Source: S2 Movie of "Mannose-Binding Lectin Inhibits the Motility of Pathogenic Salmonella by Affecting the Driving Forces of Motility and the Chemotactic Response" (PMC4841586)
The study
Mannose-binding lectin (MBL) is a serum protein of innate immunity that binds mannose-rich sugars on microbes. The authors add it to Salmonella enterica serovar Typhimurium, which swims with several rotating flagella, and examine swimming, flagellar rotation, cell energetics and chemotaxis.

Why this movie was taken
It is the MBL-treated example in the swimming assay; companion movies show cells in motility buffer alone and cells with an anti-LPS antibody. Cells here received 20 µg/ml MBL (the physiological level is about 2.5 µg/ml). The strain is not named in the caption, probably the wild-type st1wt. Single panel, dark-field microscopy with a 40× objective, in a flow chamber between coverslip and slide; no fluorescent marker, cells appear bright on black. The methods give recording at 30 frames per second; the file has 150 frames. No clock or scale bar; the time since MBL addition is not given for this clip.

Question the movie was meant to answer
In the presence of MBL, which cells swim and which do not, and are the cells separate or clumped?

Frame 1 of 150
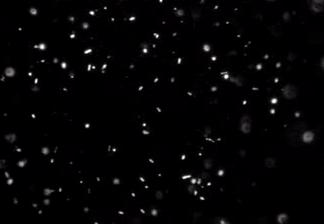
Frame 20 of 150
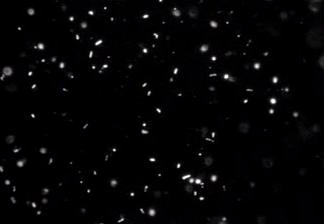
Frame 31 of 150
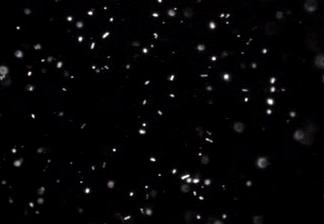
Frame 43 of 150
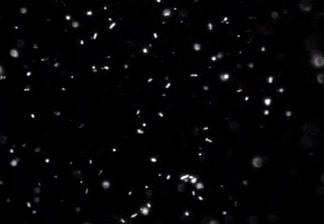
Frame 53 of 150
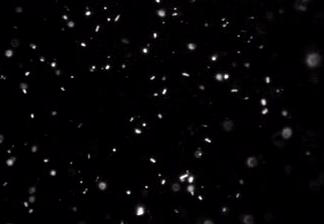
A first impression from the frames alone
The leftward drift is not steady: it starts near zero, speeds up several-fold, then levels off. Seen in the sheets: the upper bright column cell barely shifts over the first 20 frames, moves clearly by frames 39-60, and from about frame 76 moves left at a roughly constant, much higher rate. The large bottom cell, a defocused cell at the top and the broad upper-right disc speed up in the same way. Separate cells at different depths share this, so it is a ramp in chamber flow, not behaviour. This corrects the summary's 'fairly steady state'. Early non-movement cannot be scored as attachment, and the against-the-drift test for swimming changes in strength during the clip. The ramp is also useful: a passive response should scale with flow, while motor-driven or firmly attached behaviour should not.

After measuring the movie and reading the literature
Chamber flow starts up during the bacteria clip
In the one lectin-treated Salmonella clip, the liquid seems to go from almost still to a roughly steady leftward flow within about three seconds, so many passively carried bacteria appear to start moving although this says nothing about their swimming.

Three things are untested: what drove the flow, the true depth of each cell, and any role of the lectin, since there is only one lectin swimming clip.

The clip was meant to show which lectin-treated Salmonella swim. The first reader saw the leftward drift start near zero, rise and level off. That is confirmed. Of 87 cells seen both early and later, chosen without regard to direction, 55 became more leftward, 27 hardly changed and 5 went the other way; in buffer the split was 22, 78 and 21 of 121. Of 35 cells chosen only for early leftward drift, 32 sped up and one slowed.

Part of the slow start is a file artefact: frames 2 to 5 are identical, and later every fifth interval holds a double step. After correcting for this, 42 smoothly carried cells still follow one curve: 0.15 of the plateau (CI 0.06-0.26), about half until roughly frame 45, then full speed from about frame 75. The plateau describes the group; only 25 of 39 cells individually stayed within 25%, and five of 35 showed little ramp.

Moving liquid is the best reading. All seven cells that stayed strictly still shifted by at most 0.24 pixels, so the image did not move. Cross-flow speed of 11 swimmers was nearly unchanged through the start, with two exceptions. Tracks pass smoothly through the compression step at frame 61. The buffer and antibody clips, 0 of 2, have no net drift. One earlier measure, the early/late ratio of cells chosen by late drift, also gave low values in buffer (8 of 10), so I discarded it.

The consequence is for scoring. Cells above 0.25 pixels per source frame rise from 29 to 82 of 134 here, but stay at 63 of 193 and 63 of 197 in buffer. Cells with clear cross-flow motion, a partial sign of swimming, go only from 17 to 21 of 134. Of 24 cells still at first and tracked late, 11 later move, while 3 moving cells become still: early stillness is not attachment. Uncorrected flow would add apparent movers, and so tend to hide the reported inhibition (inference; how the authors scored is not stated).

The paper's text and Fig 1 show no drift or correction. The nearest paper opened, PMC9069135, already selects cells moving against drift. What remains is a quality note about one clip, not a biological finding.

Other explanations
1. Frozen, dropped or accelerated frames: partly real (frames 2-5; double step every fifth interval), but the ramp survives clock correction and cross-flow speed is near constant, 9 of 11 cells at 0.84 or more. Sole cause: <2%.
2. Stage or image drift: 7 of 7 strictly still cells move <=0.24 px net. <1%. My earlier looser 'held' group of 17 was chosen on late speed and included tracks that shifted up to about 17 px right or 35 px left (plot), so it is not used as proof.
3. Codec sticking until the keyframe: brightness steps at frame 61 (4.97 to 6.65), but positions are continuous and much of the rise is earlier. <2%.
4. Cells climbing into faster liquid: would need synchronous rise in all classes and regions. <2% as main cause; may explain exceptions.
5. Selection bias: real for the early/late ratio (buffer 8 of 10 <0.5), but the unselected and early-selected tests separate the clips. <1% as main cause.
6. Active behaviour (collective swimming, detachment, rheotaxis): one shared direction and time course; cross-flow cells are 17 of 134 early and 21 of 134 late, a small rise. <1%.
7. Flow caused by MBL: not testable here; no mechanism suggested. <1%.

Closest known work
Nearest: PMC9069135 (opened, keyword passages). B. subtilis in a holographic microscope; where thermal drift carried cells, only cells moving against it were selected as active, and the classifier was trained with and without flow. Same: passive carriage must be separated from swimming. Differs: heat-driven; no within-clip start-up in the passages read. PMC4659942 (opened, keyword passages): chamber filled by capillary forces, ends sealed with valap; no ramp in the passages read. PMC7692530 (opened): nothing relevant. PMC4841586 (source, opened): silent on flow. PMC13742569 (search abstract only): rheotaxis under imposed flow. Left as new: only the technical fact that this one clip contains a flow start-up.

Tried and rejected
Blur-based depth split failed (32 carried tracks 'sharp', 1 'mid'). A smooth exponential (time constant about 1.6 s) misses the half-speed step. The early/late ratio of cells chosen by late drift was dropped as biased. The loosely defined held group of a check was replaced by 7 strictly still cells. No absolute speed is claimed (no scale bar). A full held/carried/swimming recount was not achieved; the cross-flow proxy misses swimmers along the flow axis. A cell apparently caught near (81,182) is probably a track swap. Rheotaxis was not pursued.

